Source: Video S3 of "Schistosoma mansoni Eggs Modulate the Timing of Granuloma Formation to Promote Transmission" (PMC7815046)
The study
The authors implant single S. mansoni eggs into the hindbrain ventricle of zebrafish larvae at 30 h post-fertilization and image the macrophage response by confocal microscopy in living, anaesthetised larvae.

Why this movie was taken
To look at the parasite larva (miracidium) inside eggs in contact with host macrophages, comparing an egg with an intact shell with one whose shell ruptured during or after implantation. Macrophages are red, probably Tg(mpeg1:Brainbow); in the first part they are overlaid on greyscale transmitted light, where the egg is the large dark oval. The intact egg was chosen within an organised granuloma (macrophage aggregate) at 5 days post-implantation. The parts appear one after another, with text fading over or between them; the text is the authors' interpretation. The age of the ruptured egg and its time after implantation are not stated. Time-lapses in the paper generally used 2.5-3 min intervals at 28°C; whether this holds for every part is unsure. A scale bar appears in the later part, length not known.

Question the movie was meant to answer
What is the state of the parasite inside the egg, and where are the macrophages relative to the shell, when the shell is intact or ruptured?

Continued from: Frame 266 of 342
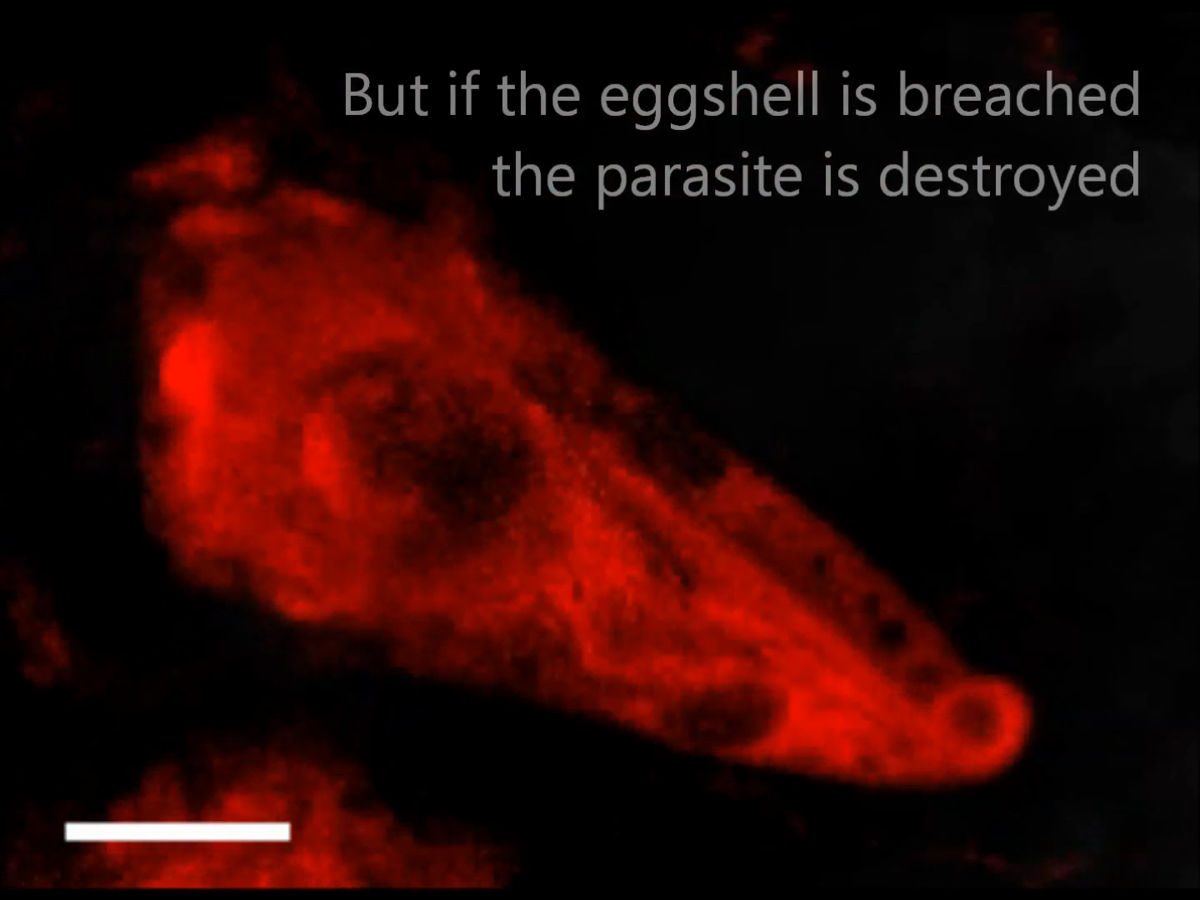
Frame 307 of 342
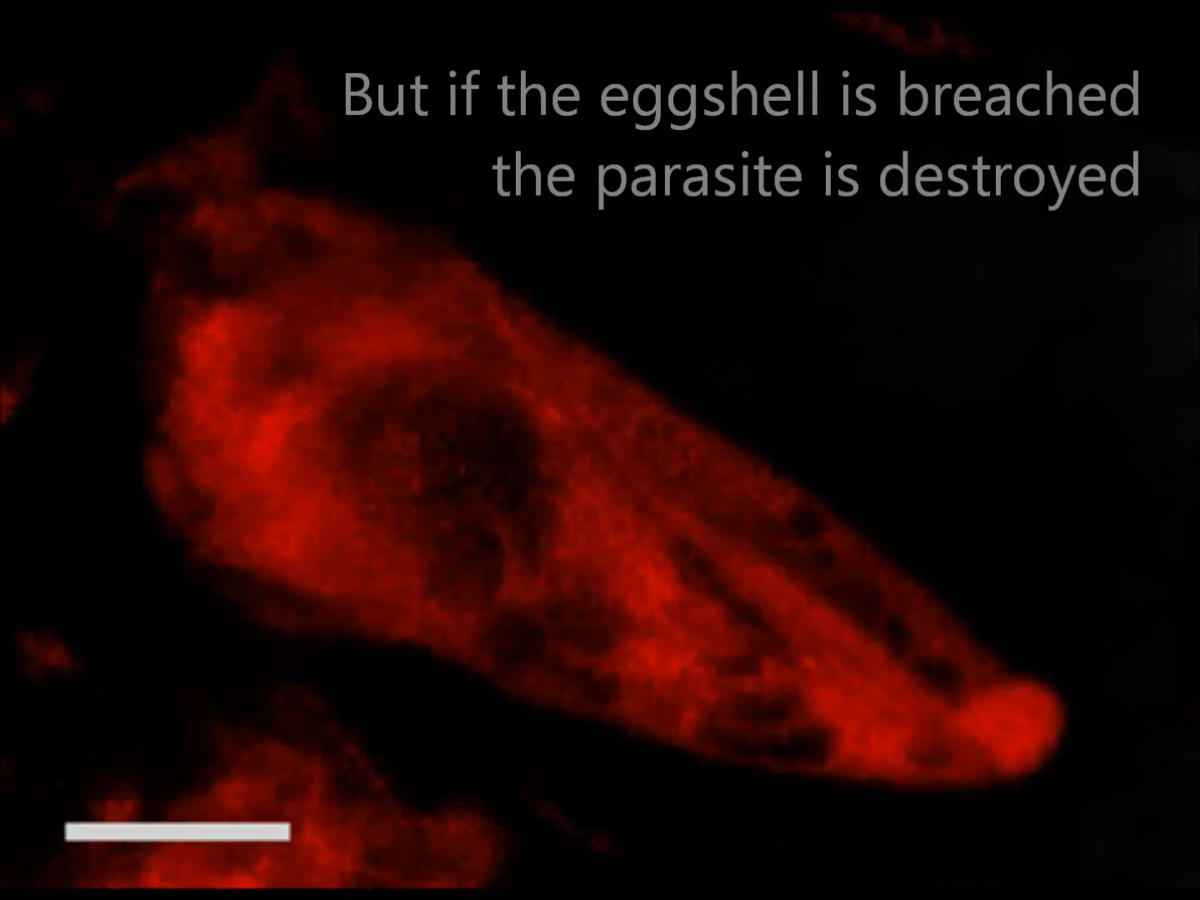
The macrophages in the ruptured egg keep turning over their internal compartments, with no net progress toward clearing the egg's contents. The blunt-tip compartment shrinks and fills with labelled cytoplasm early on and stays closed. The lower-flank oval flattens and disappears, then several smaller compartments open along that flank. Such reversibility does not fit a steady fusion of phagosomes. It fits vacuoles forming and collapsing, or cells shifting through the focal plane.

The dark region at the wide end behaves differently: it never closes. It broadens through much of the interval and then its darkest part contracts again, while the macrophages beside it rearrange and briefly surround another round space. It could be parasite residue, unlabelled cells or a cavity, but this swelling and shrinking gives no sign of steady consumption. The lengthwise clefts, blurred for a while, reopen, again suggesting gaps between mobile cells. The final dimming is a video fade, since the scale bar dims too. Macrophage occupation is well supported; parasite killing is not directly seen.

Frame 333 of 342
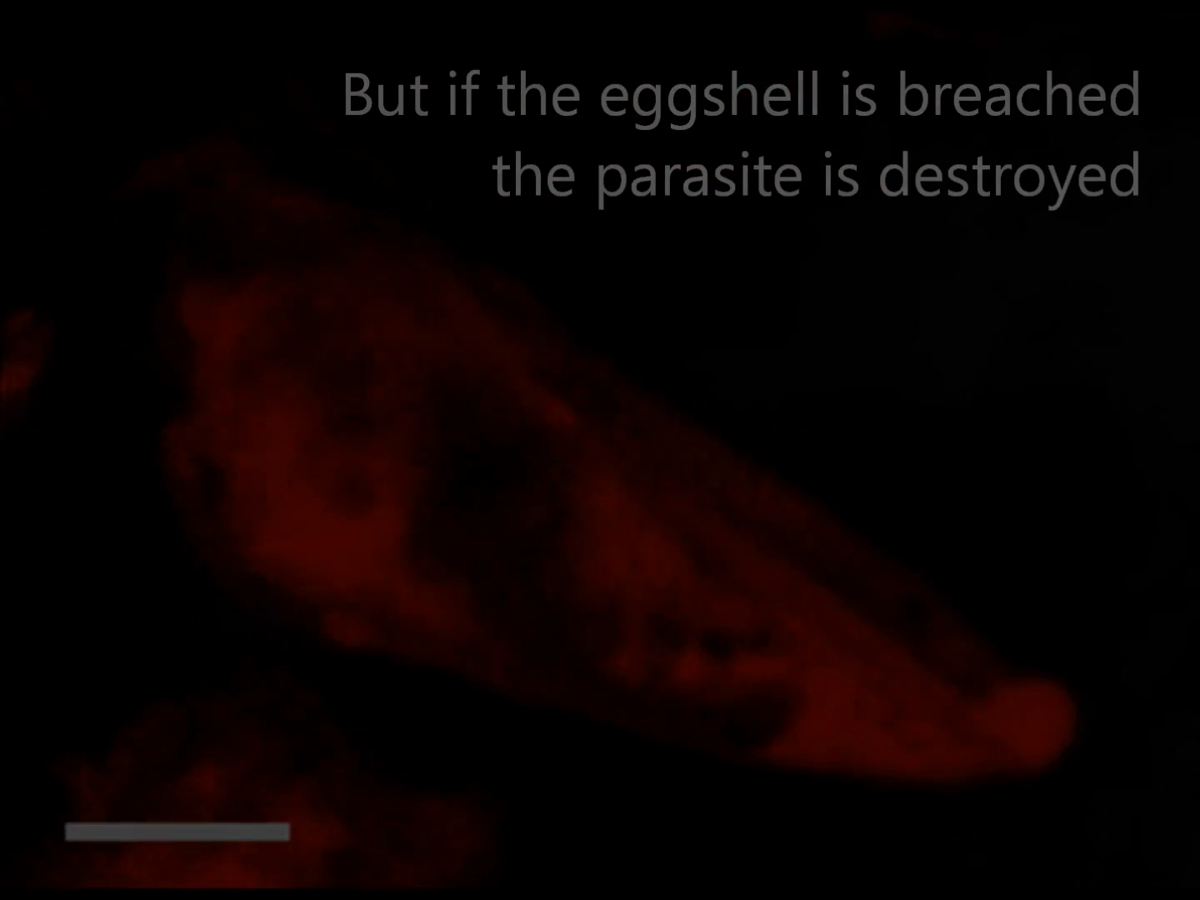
The macrophages in the ruptured egg keep rearranging right up to the end, and the fade, which dims the scale bar too, says nothing about their health. At the wide end, labelled cytoplasm briefly encloses a second round space beside the main dark region, then that boundary is lost. Later a broad wedge of macrophage signal occupies the wide-end side, leaving the dark region narrower along the egg but stretched across the mass. Its area does not fall, so this is a change of shape, by cells pushing around parasite residue or into a cavity, or by a shift in depth, and not evidence of digestion.

Small compartments along the lower flank again close and reopen in new places. At the last time point a much larger, crescent-shaped space opens along that flank all at once, with a row of small round spaces above it. Such an abrupt opening fits cells parting or moving out of the focal plane better than slow digestion. The blunt tip stays filled, supporting reversible vacuole or cell-shape changes within a stiff casing.

Together, the recordings support the shell as the barrier: macrophages cuff an intact egg but occupy a ruptured one. Whether they killed the larva or cleared one already dying from the rupture remains unresolved.

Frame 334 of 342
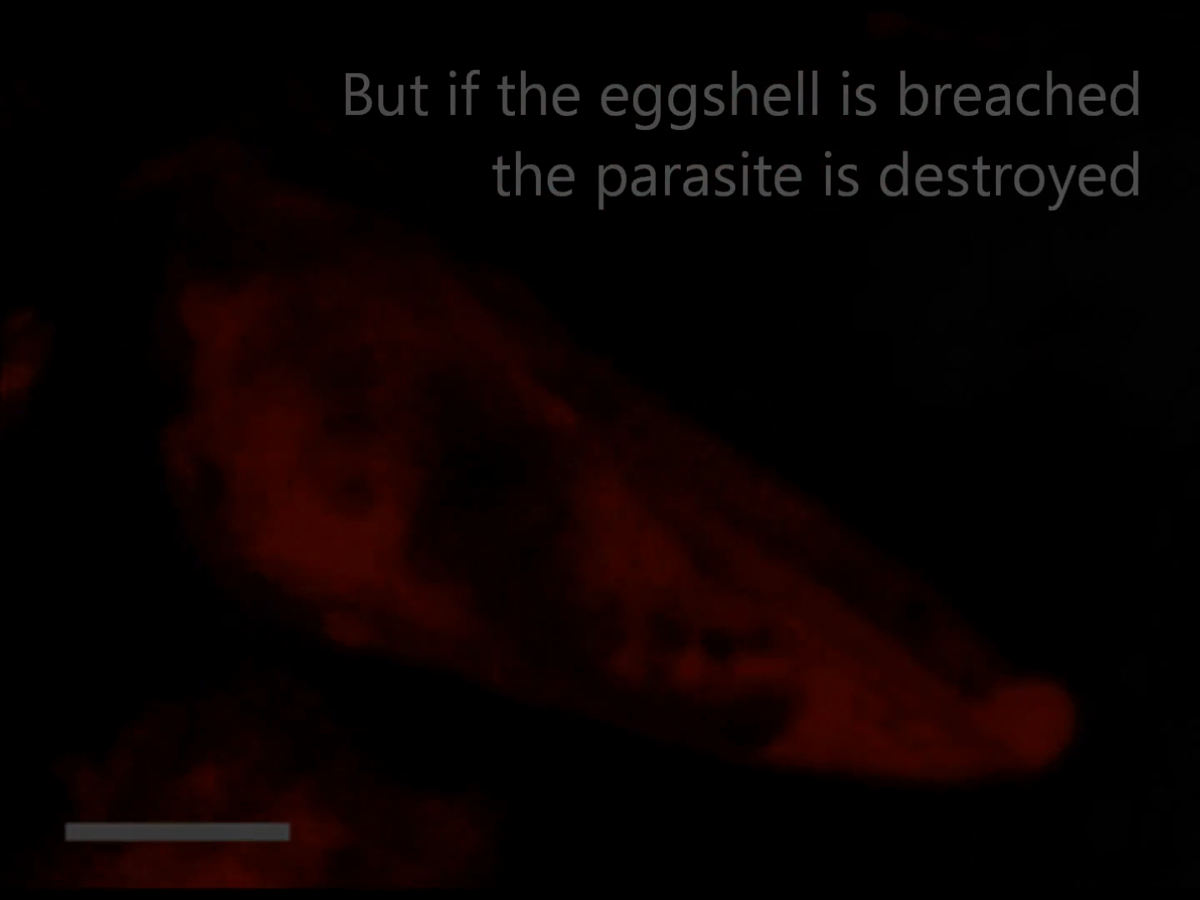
The macrophages in the ruptured egg did not visibly change over this single step, but that tells us nothing about their pace: each time point of this recording is held for three frames, and this step falls within one hold. The dark region, lengthwise clefts, compartments along the lower flank and filled blunt tip therefore keep their arrangement, and the slight further dimming belongs to the video fade.

The macrophage wedge at the wide end is not solid: at least one small round unlabelled space sits within it, with a fainter one beside it, both already present in the previous frame. These could be phagosomes or vacuoles, or a nucleus that excludes the label, so they do not by themselves show that parasite material is being digested. Still, no organised larva is recognisable, and its killing remains inferred.

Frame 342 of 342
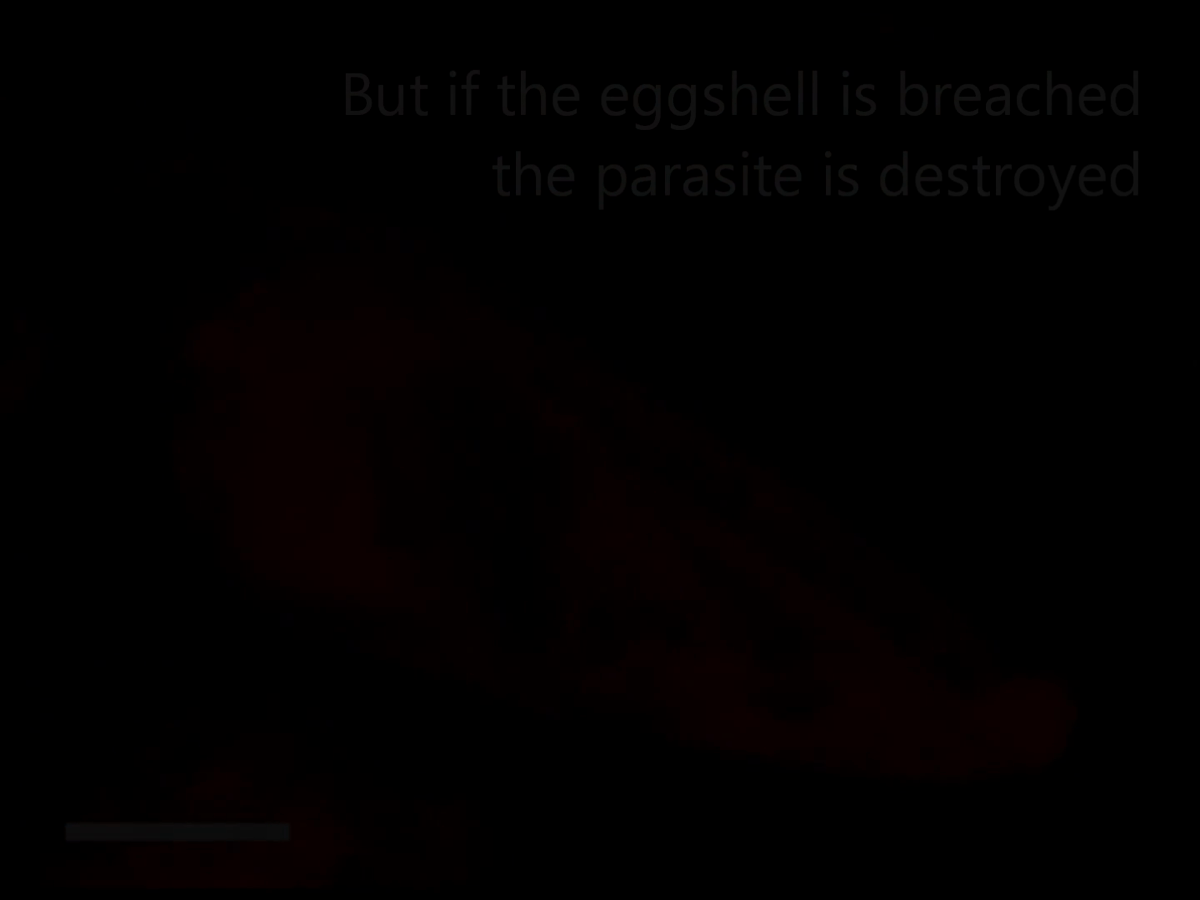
The macrophages in the ruptured egg keep reshaping to the last frame. The clearest evidence is the large crescent-shaped space along the lower flank: labelled cytoplasm partly fills it at the next time point and completely fills it at the one after, while the whole picture is fading, so the fade cannot explain the gain. A small round compartment nearer the blunt tip opens and fills over the same two steps. If the paper's usual interval of 2.5-3 min applies, these spaces close within about six minutes, which fits vacuoles or gaps opening and closing, or cells moving through the focal plane, more than digestion. In the last two frames the picture is too dim to trust the dark spaces that stand out.

The dark region persists across the mass, from beneath the straight flank toward the lower one, still with no sign of being consumed. The small round spaces in the wide-end wedge are gone at the first new time point, when the cells are still readable, so they too were short-lived or left the focal plane.

The movie therefore ends with active macrophages occupying a ruptured egg and no recognisable larva. That is consistent with destruction after a breach, but the breach, entry and killing were never seen.

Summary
A schistosome egg presents macrophages with a stiff shell that separates them from the larva. From other work, antigens secreted by mature eggs, largely by the envelope around the larva, leave through shell pores and recruit the macrophages (PMC2575399, PMC7845976). Around the intact egg, five days after implantation (frames 1 to about 166), macrophages formed a cuff, flattened against the narrow end and looser elsewhere, with more along the granuloma's outer edge. The larva kept smooth boundaries and rounded compartments. This part is one series through focal depth, replayed about every 33 frames, with the far end dissolving into the near end between passes, so its shifts are not migration or larval movement.

The second part dissolves in over frames 167-182 and shows a ruptured egg. Macrophages packed a tapering space, probably inside the remaining shell, with no organised larva recognisable. Each time point is held for three frames, giving about 58 time points. Between frames 182 and 342 small unlabelled compartments opened and closed, clefts widened and narrowed, and a large dark region swelled, shrank and changed shape but persisted. These changes suggest living, mobile macrophages, although focal shifts may contribute. The final dimming is a video fade. Elapsed time is not stated; at the paper's usual 2.5-3 min interval it would be roughly two and a half to three hours.

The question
The movie answers this partly. Macrophage position is the clearer half. With the shell intact, macrophages border it and none is distinct within the larva where it is sharply focused (frame 16). Signal over the egg in frame 140 is two depths blended: cells over the shell's margin on the near side and at the narrow end on the far side. The series probably does not reach the shell's top and bottom, so full cover is untested. With the shell ruptured, macrophages appear to occupy the egg's interior (frames 182-342, clearest at 224 and 307), though the shell itself is not visible there.

Parasite state is less certain. The intact larva is well organised, consistent with survival, but a replayed depth series cannot show independent movement. The ruptured egg shows no recognisable larva, consistent with destruction, but the breach, macrophage entry and killing were not seen. One egg per condition, with unmatched ages, cannot establish cause.

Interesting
1. Macrophages flatten into stacked curved layers at the intact egg's narrow end, but are rounder elsewhere (frame 16). Shell curvature, local antigen or epithelioid adhesion might cause this; another movie of this study shows E-cadherin outlining cells in a granuloma. The shape difference is clear, its cause unknown. Imaging an E-cadherin reporter around eggs and antigen-coated or inert egg-shaped beads would separate these.

2. Macrophages in the ruptured egg form a nearly confluent mass with few visible borders (frames 224 and 307). Epithelioid macrophages around implanted eggs in this model also lose visible boundaries (PMC7845976), so this need not come from rupture. They could be fused, tightly adherent or merely overlapping; I have low confidence in fusion. Mosaic multicolour labelling with membrane and nuclear markers would distinguish these.

3. Small unlabelled compartments come and go, a large one along the lower flank opening in one time point and filling within two (frames 332-338), while the large dark region persists without net loss. Macrophages may process accessible material while a resistant remnant stays, but such fast, reversible spaces could as well be vacuoles, gaps or cells leaving the focal plane. I am fairly sure of the changing pattern, and unsure of digestion. Prelabelled parasite tissue, a lysosomal dye and full z-stacks over time would test it.

